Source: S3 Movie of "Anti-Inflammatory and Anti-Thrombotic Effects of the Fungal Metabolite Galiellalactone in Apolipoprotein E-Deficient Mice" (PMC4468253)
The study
The authors feed atherosclerosis-prone ApoE-deficient mice a normal or western-type diet, give the western-diet mice galiellalactone or vehicle, and examine inflammatory gene expression, blood clotting and platelets at an injured artery.

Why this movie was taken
It is one of three companion movies (normal diet; western diet plus vehicle; western diet plus galiellalactone). This one shows a mouse on western diet for 18 weeks, injected with galiellalactone (10 mg/kg) every other day for the last 6. The left common carotid artery was tied off for 5 min to injure it, then released. Platelets from a donor mouse of the same genotype, labelled with a carboxyfluorescein dye (green), were injected through a jugular vein catheter. Single panel, intravital wide-field epifluorescence with a 10x objective, filmed 30 min after the ligation; the frame interval is not given. The authors count a platelet as adherent if it does not move or detach for 20 s. Scale bar 100 µm.

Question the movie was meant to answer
How do the labelled platelets behave at the injured vessel wall in a galiellalactone-treated mouse, and how many stay attached?

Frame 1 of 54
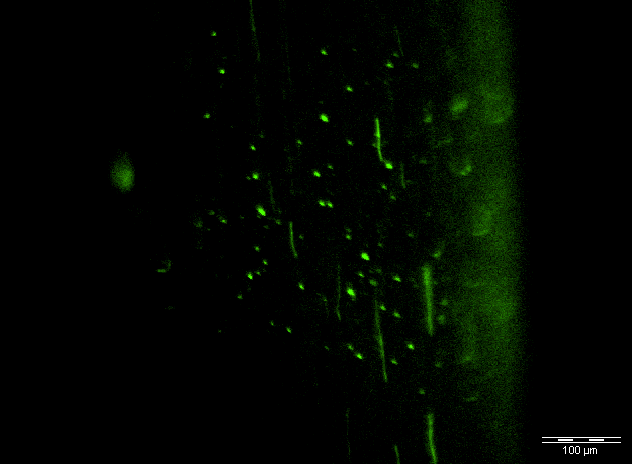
The system is a carotid artery 30 minutes after a 5-minute ligation, in a galiellalactone-treated, ApoE-deficient mouse on a western diet. Crushing an artery this way typically damages endothelium and exposes collagen, which binds von Willebrand factor. In arteries generally, platelets tether to that factor through GPIb, which slows them; collagen signalling through GPVI then activates integrin αIIbβ3, which secures adhesion and links platelets together. Galiellalactone, known elsewhere as a STAT3 inhibitor, would probably act indirectly, by lowering inflammatory and procoagulant gene expression in the wall or blood. The movie tests how many platelets stay attached.

Only dye-labelled donor platelets are visible, so the mouse's own platelets, red cells and any fibrin go unseen. Blood is flowing: several platelets travel far enough during one exposure to draw streaks of roughly 50–90 µm along the vessel axis. Several dozen others appear as compact spots, so they are stationary or very slow, probably at the wall. They are scattered, mostly single or in small groups, with no large labelled thrombus in view. The diffuse glow along one side is probably out-of-focus wall or tissue. One frame cannot separate firm adhesion from brief tethering; that needs the 20 s criterion.

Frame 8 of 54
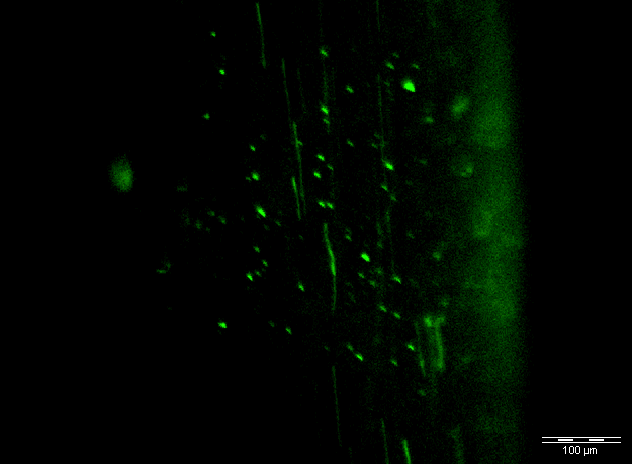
The injured wall is holding most of its platelets against flow, with a smaller set exchanging on top. Most of the compact spots, including the close pair near mid-vessel, keep their positions across the interval while other platelets streak past. This favours real attachment, probably by activated αIIbβ3, since GPIb tethers alone usually let platelets creep or release. One bright mid-vessel platelet appears to do both: it shifts about 9 µm along the vessel toward its upper end by frame 4, in shortening steps, and then stays put. Without a frame interval, the 20 s criterion still cannot be applied.

Some contacts are brief: a bright spot in the lower mid-vessel is gone by the next frame, and another nearby lasts only about two frames, consistent with tethering that never becomes firm. Arrivals also occur. A larger, brighter body, about 10–14 µm across, appears at frame 4, slips about 5 µm the same way by frame 7 and then stays; it is probably a small platelet clump, though a dye-carrying leukocyte is possible. Another bright spot settles near the vessel's dimmer edge over the last two frames. Gains and losses look roughly balanced, and no labelled thrombus is growing.

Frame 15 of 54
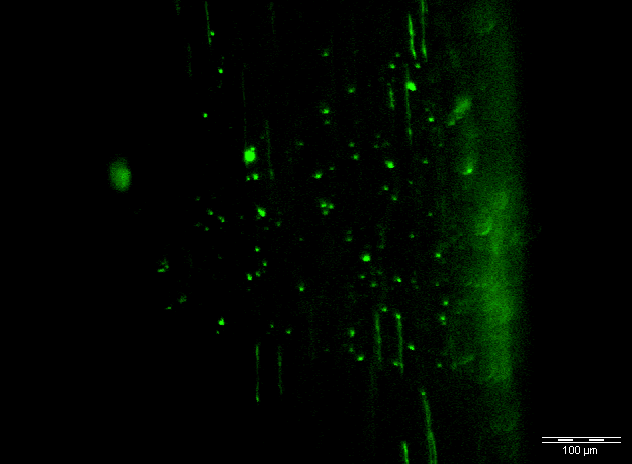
The attached layer is largely stable, while the platelets above it keep sampling the wall and mostly leaving. Most compact spots from frame 8 are still in place, including the large bright body from earlier. In several frames they all smear in one shared oblique or sideways direction, then sharpen again; the wall probably moves beneath them with pulse or breathing, which supports true wall attachment.

Turnover occurs at the margins. The mid-vessel pair gains a third platelet by frame 14 and it is still there now, perhaps captured through fibrinogen-bridged αIIbβ3, though it may simply have bound exposed matrix nearby. At frame 9 a small platelet about 50 µm from that pair brightens for a single frame, probably because a visitor landed on it, and it is back to its usual brightness at frame 10. Larger bright bodies in frames 10, 13 and 14 each pause for a single frame, so these contacts did not hold. Another, about 15 µm across, has just appeared beside attached platelets; whether it holds is undecided. No labelled thrombus is building, but without the companion movies this cannot be credited to galiellalactone.

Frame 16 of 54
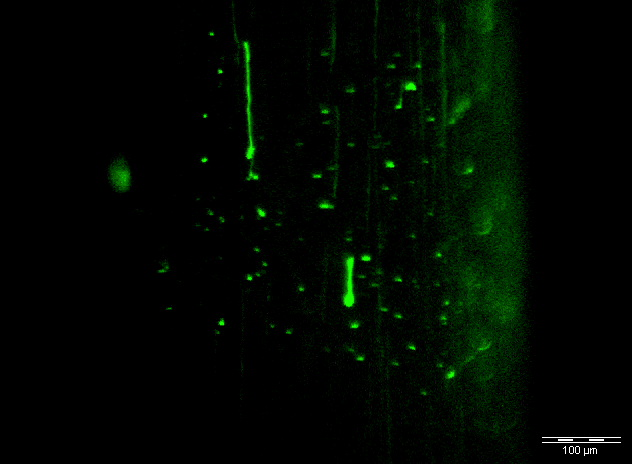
The newly arrived large body has probably let go, so that contact stayed brief while the firmly attached layer beneath stays put. Where it rested beside attached platelets, a smaller bright spot now joins a streak of about 140 µm, as expected if it detached during the exposure; a second body stopping at the same site would look similar. A second large body, just beside attached platelets in mid-vessel, leaves a track of roughly 55 µm swollen at both ends, so it slowed or paused at each: stop-and-go contact, probably selective tethering by a platelet clump or a dye-carrying leukocyte.

One small platelet nearer the lower vessel sits about 11 µm farther along, in the direction the released body seems to have gone, while its neighbours hold. That suggests creeping on GPIb tethers, though replacement is possible. Two small spots are new, and one near the sparser margin is gone. The mid-vessel trio is smeared sideways by wall motion, so its members cannot be counted.

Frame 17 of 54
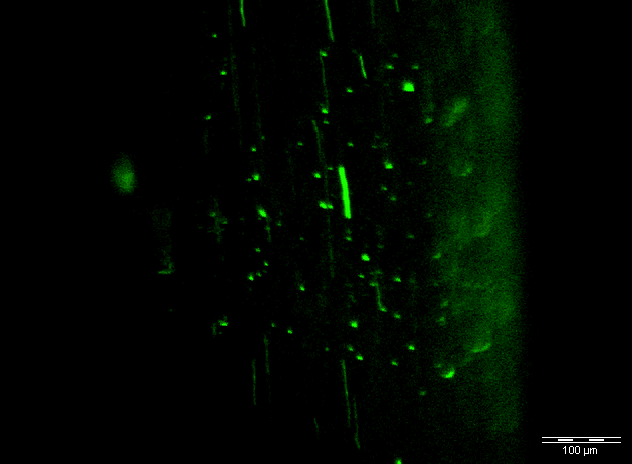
The attached platelets ride the wall as the artery narrows: platelets on the two sides draw about 2% closer together while mid-vessel ones hardly shift. Opposite movement on the two sides points to elastic recoil with the pulse more than breathing, and supports firm anchoring to the wall.

The earlier large bodies did not hold: both tracks are gone, leaving only small spots where the first ended, so their contacts were brief. A bright body in mid-vessel now draws an even track of about 65 µm without swollen ends, so it did not pause; it may be the second body again or another. The longest faint platelet streak is longer, so this body is slower, probably rolling or travelling in slow near-wall flow.

The trio site stays occupied, with at least two platelets resolved. A small platelet beside the long-held bright body is gone, either released or merged into it.

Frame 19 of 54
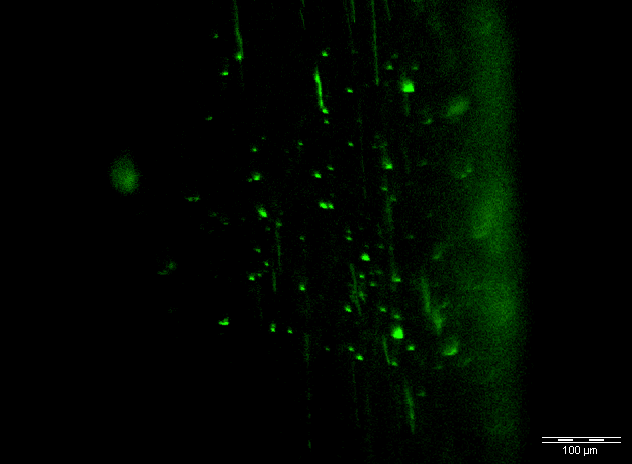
The injured wall still holds most of its platelets while it captures new ones and lets others creep along it. One small platelet toward the lower vessel, probably the suspected creeper from frame 16, advances along the vessel axis by roughly 15 µm and then only about 6 µm, while its neighbours hold still. That steady, slowing path strengthens the creeping reading: GPIb bonds to von Willebrand factor probably form and break in turn, and stronger integrin bonds may be starting to brake it. It has not yet arrested.

A large body, about 15 µm across, has landed between attached platelets and stays in place in two consecutive frames, longer than most earlier large visitors. A second, nearby, pauses for one frame and leaves, and the fast body from frame 17 leaves nothing behind. On the sparser side, a single attached platelet becomes a close pair, so local recruitment continues, though no labelled thrombus is building.

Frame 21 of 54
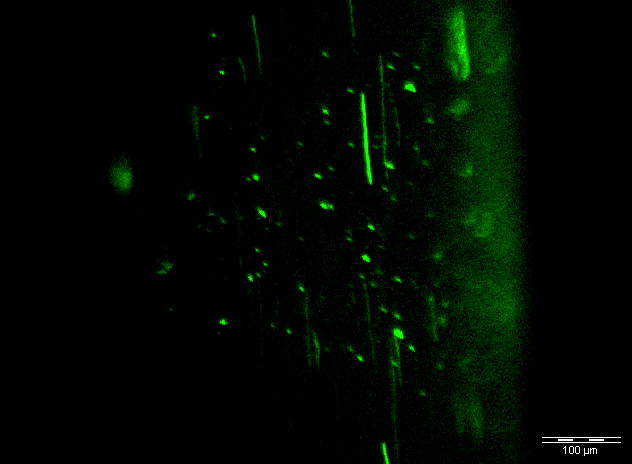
The wall keeps its anchored platelets and tests passing ones, and most of those still leave. The large body from the last interval stays in place through both new frames, so its bonds now outlast those of most large visitors, probably because more integrin contacts share the drag. Another bright body settles nearby in frame 20 but is gone by frame 21. A third draws a stepped track of roughly 100 µm beside an attached platelet and leaves that platelet in place; it may have brushed past without being captured. A bright body now crosses mid-vessel in an even track of about 115 µm, without pausing.

The creeping platelet did not arrest: its site is empty at frame 20 and no spot lies just ahead of it, so the slowing seen before was not the start of firm adhesion, and its tethers probably failed. New small spots appear in mid-vessel and toward the glowing side, too recent to call adherent. No labelled thrombus is building.

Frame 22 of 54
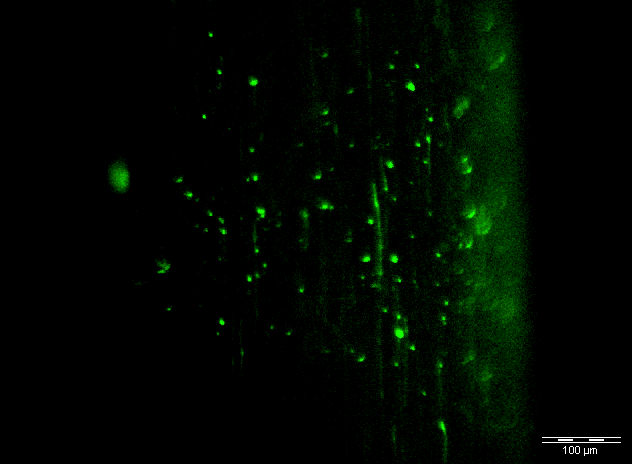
The injured wall keeps its anchored platelets while new bodies test it. The large bodies held through the last interval remain, so their bonds still withstand the drag. Two more, about 9 µm across, appear as compact spots, one beside a held body in mid-vessel and one in the upper vessel on the sparser side. Both probably tethered, but one frame cannot show whether integrin bonds will secure them. A small mid-vessel platelet, new at frame 21, now lies about 8 µm farther toward the upper vessel, the same direction as the earlier creeper, so it is probably creeping too. A small platelet near the opposite side carries a faint track, so it probably stopped for only part of the exposure.

The bright mid-vessel track of frame 21 is matched by a dimmer one of similar length starting almost where it ended. For one body to draw both it would have to travel against the direction in which platelets creep, so a second body is more likely.

Platelets on the two sides move about 1% apart while mid-vessel ones barely shift. This reverses the narrowing in frame 17 and fits pulsatile stretch of a wall to which they are anchored. No labelled thrombus is building.

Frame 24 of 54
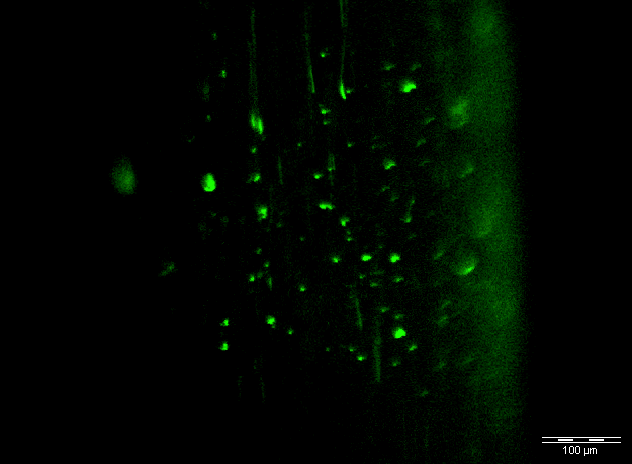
The injured wall draws a burst of new contacts while most of its anchored platelets hold. At frame 24 at least five bright bodies appear as compact spots: the largest (roughly 20 µm) on the sparser side, and others close to small platelets already attached. These are probably clumps or dye-carrying leukocytes; one frame cannot show whether they hold.

The upper-vessel body from frame 22 lasts through frame 23, then is gone. A long track now runs through its site from two elongated bodies lying side by side about 50–60 µm lower. Platelets so far have crept toward the upper vessel, so these bodies probably lay upstream, paused there and were then carried through the site; they may have knocked the attached one loose, though independent release would look similar. The large mid-vessel pair persists, so the newer of the two is outlasting typical tethers. The platelet that seemed to stop partway through frame 22 did not stay.

Platelets on the two sides close in again by about 2–3%, and many dim or blur as the wall leaves focus, so their fading is not evidence of detachment.

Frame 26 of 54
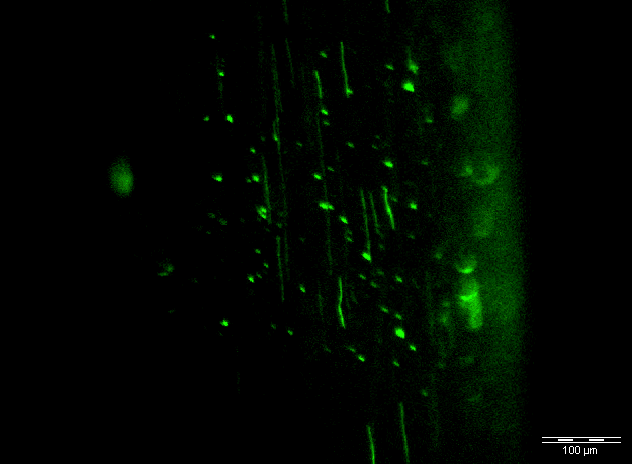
The wall rejects most of the burst of contacts seen at frame 24 and keeps its older anchored layer. One bright lower-mid-vessel body is gone by frame 25. The largest one, on the sparser side, holds through frame 25 and then leaves, with only a small platelet near its site. Another on that side smears toward the upper vessel, the way platelets creep, as it apparently lets go. These bonds probably failed before enough αIIbβ3 engaged. One mid-vessel arrival of the burst does keep its site through frame 26.

Of two neighbouring large bodies in mid-vessel, one remains. The other has a track leading away from it in the creep direction at frame 25 and is gone at frame 26, so it was probably released near that exposure, though a body passing over it and knocking it free fits too. Small platelets that had dimmed reappear sharply at the same sites, confirming that they never detached.

Testing continues: long tracks are more numerous, and several spots are new. Along the blurred side wall, large out-of-focus bodies also come and go, one leaving a trail of about 40 µm, while two persist. No labelled thrombus is building.

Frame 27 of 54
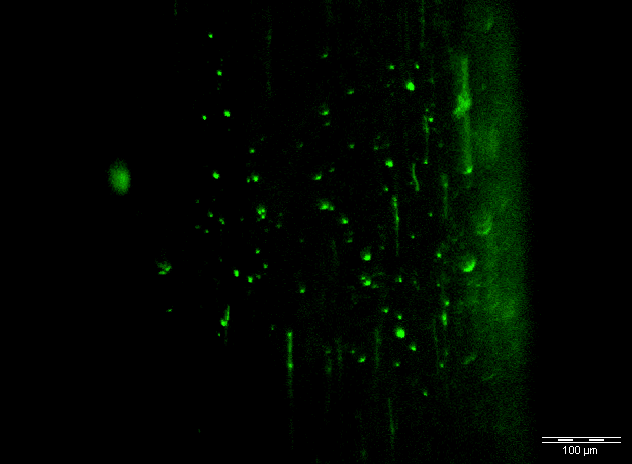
The injured wall keeps its anchored layer and exchanges a few bodies at the margins. In mid-vessel, the large body that a track ran into at frame 26 is still in place, so that encounter did not dislodge it. Just beyond it toward the lower vessel, probably upstream, a new bright body sits among small attached platelets, perhaps captured through fibrinogen bridging to them or simply through exposed matrix. Another has appeared beside a small group on the sparser side.

Losses continue: one bright body nearer the blurred side is gone. Lower in the vessel, a track reaches the site of a small platelet from a bright knot about 40 µm away on the upstream side. A body that paused there and was then carried past the platelet fits best, because a platelet released from that site would have had to move against the direction of creep.

Along the blurred side wall, one large body remains while the one with the trail has gone. A track of about 145 µm joins two sites occupied at frame 26, probably stop-and-go contact. Platelets on the two sides move about 1–2% apart, fitting pulsatile stretch. No labelled thrombus is building.

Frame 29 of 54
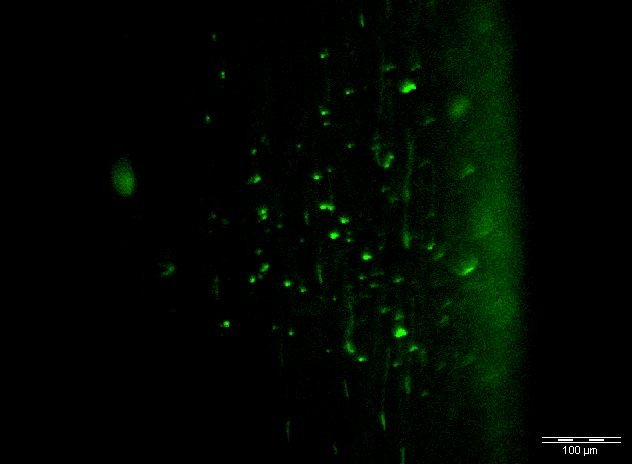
The wall keeps its long-held layer while shedding recent visitors. Three bright bodies on the sparser side are gone by frame 28, and so is the newcomer that sat among small platelets in mid-vessel. Those small platelets remain, so lying beside attached neighbours did not secure it. Two bodies land in mid-vessel at frame 28 and are still there at frame 29, one about 10 µm across and one smaller on the sparser half; both are too recent to call firm.

Both sites along the side-wall track of frame 27 stay occupied, so a body passing held ones now fits better than stop-and-go movement there. The small platelet lower in the vessel also still sits where that frame's knotted track reached it.

Stop-and-go contact does appear in a track of about 135–150 µm with two swellings, probably repeated GPIb tethering. Another track runs into a held body without displacing it. The two sides draw 2–3% closer again as the wall narrows; blurring near the glowing side is motion or defocus, not loss. No labelled thrombus is building.

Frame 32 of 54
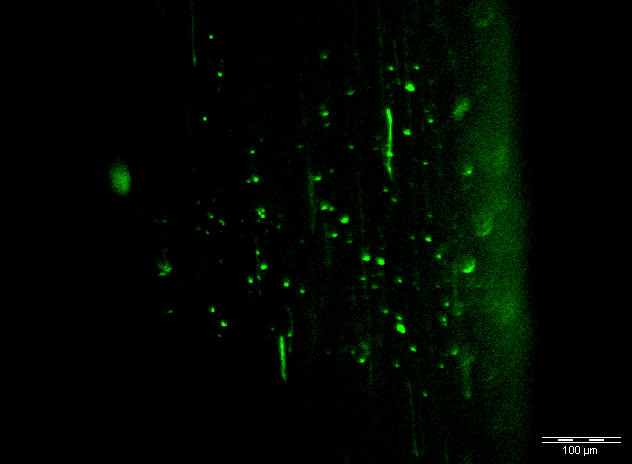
The wall gains new bodies and keeps them, while one of its oldest bright platelets begins to slip. At frame 30 a compact bright body appears in mid-vessel, about 20 µm from a long-held one, and stays put through frame 32. A track of about 130 µm leads away from it in the direction platelets creep, so the track probably belongs to a second body, or to part of a clump that went on while the rest held. GPIb tethering followed by αIIbβ3 bonds would explain the arrest, though 20 s cannot be confirmed. A second new body, farther toward the upper vessel, also holds from frame 30 onward.

An upper mid-vessel platelet present since frame 1 moves about 13 µm along the wall from frame 29 to frame 32 without leaving, in the same direction as earlier creepers; its bonds are probably giving way and reforming, and this looks more like creep than replacement. A bright track passes over it in frame 32.

Other contacts fail. A bright upper-vessel arrival lasts one frame, and a bright mid-vessel body of frame 29 has given way to a smaller spot, perhaps a clump leaving one platelet behind. Even, bright tracks in frames 31 and 32 show bodies passing without pausing. Large out-of-focus bodies come and go along the side wall.

Platelets blurred at frame 29 sharpen at the same sites, confirming retention. No labelled thrombus is building.

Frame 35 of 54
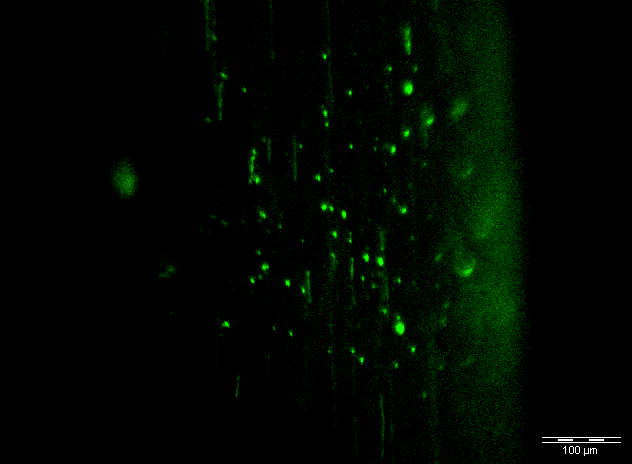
The wall gains and keeps new platelets or clumps while its anchored layer holds and a few members slip along it. The body that landed beside a long-held neighbour at frame 30 is still attached. Two more bright bodies arrive at frame 33, one in mid-vessel and one on or beside a small platelet nearer the glowing side, and both remain at frame 35. That outlasts most visitors and suggests integrin bonds are forming, though 20 s cannot be confirmed.

Losses offset this: a bright mid-vessel body is gone by frame 33, and a platelet on the sparser side by frame 34. Two attached mid-vessel platelets advance about 6–8 µm toward the upper vessel: one, held since frame 24, in a single step between frames 32 and 33, the other, the older one already slipping, more gradually until frame 34. Then both stop. Every clear creep so far runs this way while small neighbours stay fixed, so blood probably flows toward the upper vessel, and drag pulls weakly bound platelets along in steps.

By frame 35 the sides draw about 2% closer. Tracks look shorter than at frame 33, but frame 29, when the wall was narrower still, showed tracks over 130 µm, so wall narrowing need not mean slower flow. No labelled thrombus is building.

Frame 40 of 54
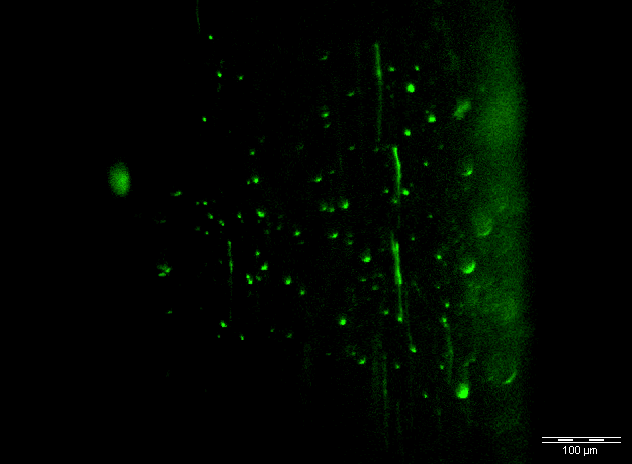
Creeping now shows two outcomes, arrest and loss, while the wall keeps most of its anchored platelets. One mid-vessel body, held since frame 24, slips about 13 µm toward the upper vessel from frame 36 to frame 39 and is still attached. The mid-vessel arrival of frame 33 probably moves about 15 µm between frames 35 and 36 and a further 9 µm by frame 40; the first step is large enough that replacement is possible. In contrast, the old upper mid-vessel platelet, which had crept about 24 µm by frame 34, is gone at frame 36. Bonds probably break and reform one patch at a time, and a platelet that slips can either re-anchor or be lost.

Larger bodies also go. One of the close mid-vessel pair is gone by frame 38. The large body lower in mid-vessel, which has itself slipped about 12 µm since frame 29, holds through frame 39 and is gone at frame 40, while the small platelet beside it stays. Drag alone could free it, since a large body projects farther into the flow. These losses weaken my suggestion that integrin bonds were securing such arrivals; the body nearer the glowing side does remain.

Several bright visitors pause on or beside small attached platelets for one or two frames, then leave them in place. Platelets on the two sides now lie about 2% farther apart than at frame 35, consistent with wall stretch. Many small spots on the sparser side probably came into focus rather than arriving together. No labelled thrombus is building.

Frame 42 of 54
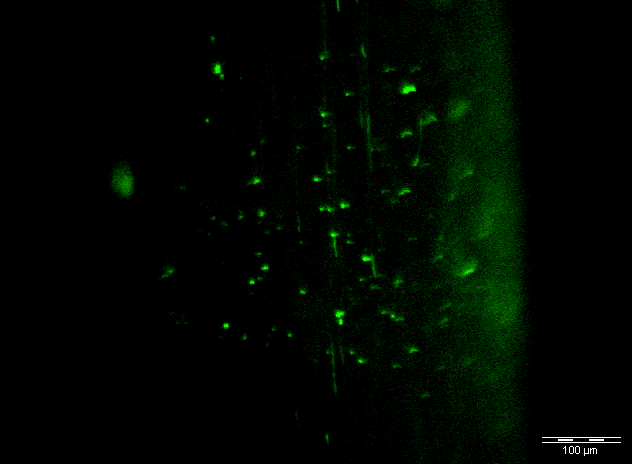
The injured wall sheds one newcomer, keeps others and continues to lose a few small platelets. The largest body from frame 40, low beside the glowing wall, is gone by frame 41, so its tether was brief. A bright mid-vessel body appears at frame 41 beside a small platelet and leaves by frame 42, with that platelet still attached. Two arrivals last both frames: one beside a small platelet on the sparser side, the other about 9 µm from the frame 40 arrival low in mid-vessel, making a close pair. A third has probably held too, but a track now runs into it. Two small mid-vessel platelets disappear by frame 41, one of them attached since frame 28, showing that small size does not guarantee retention. The two mid-vessel bodies that had been creeping now keep their sites, so they have probably re-anchored.

By frame 42 platelets on the two sides have drawn 2–3% closer. Those near the glowing wall smear sideways while mid-vessel ones smear less, fitting wall movement with the pulse during the exposure. Visible tracks are again mostly about 20–70 µm, against more than 150 µm at frame 41, but track length has not followed wall spacing consistently, so this does not show slower flow. No labelled thrombus is building.

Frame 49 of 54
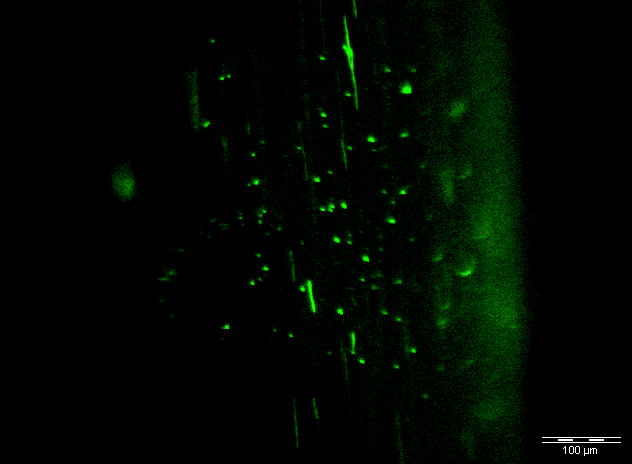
The injured wall keeps its anchored layer and most of its re-anchored bodies while visitors come and go around it. The sparser-side arrival of frame 41 is gone by frame 43, leaving its small neighbours attached. The low mid-vessel pair drops to one, but it is the newer member that stays; the frame 40 arrival has left, with a short track just beside its site, consistent with release.

In mid-vessel a creep can be followed step by step. The body crossed by a track at frame 42 is gone at frame 44, and a newcomer sits about 26 µm upstream of its site. That newcomer then moves about 17 µm toward the vacated site by frame 49, fastest across frames 45–47 and by only about 1 µm per frame after that, while small platelets beside it stay fixed. GPIb bonds probably gave way under drag until enough integrin bonds formed to brake it.

Near the glowing side, large visitors overlie two small platelets at frames 44 and 47, yet both platelets persist, suggesting that visitors rarely form lasting platelet–platelet bonds. Two bright bodies that settled by frame 47 still hold, perhaps through αIIbβ3. An upper mid-vessel arrival at frame 48 becomes a knot on a 120 µm track, probably let go or was brushed. No labelled thrombus is building.

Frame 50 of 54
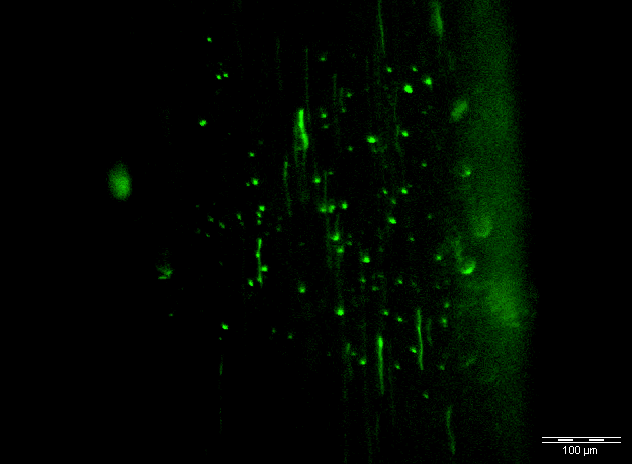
The wall keeps its anchored layer while it is stretched, and bodies at the margins still exchange. Platelets on the two sides move about 1% farther apart while mid-vessel ones barely shift, and several that were smeared now appear as sharp points at the same relative sites, again fitting anchorage to a pulsing wall.

The upper mid-vessel body that formed the knot at frame 49 is gone, so its contact was brief. Two bright spots are new: one near the glowing side, about 25–30 µm from a long-held body, and one in mid-vessel, about 15–20 µm from the body that had been creeping. Both probably tethered, but one frame cannot show whether αIIbβ3 will secure them. The creeping body moves only 3–4 µm more and remains attached. A bright body travels only about 50 µm, probably slowed near the wall, and another passes beside a held platelet without removing it. No labelled thrombus is building.

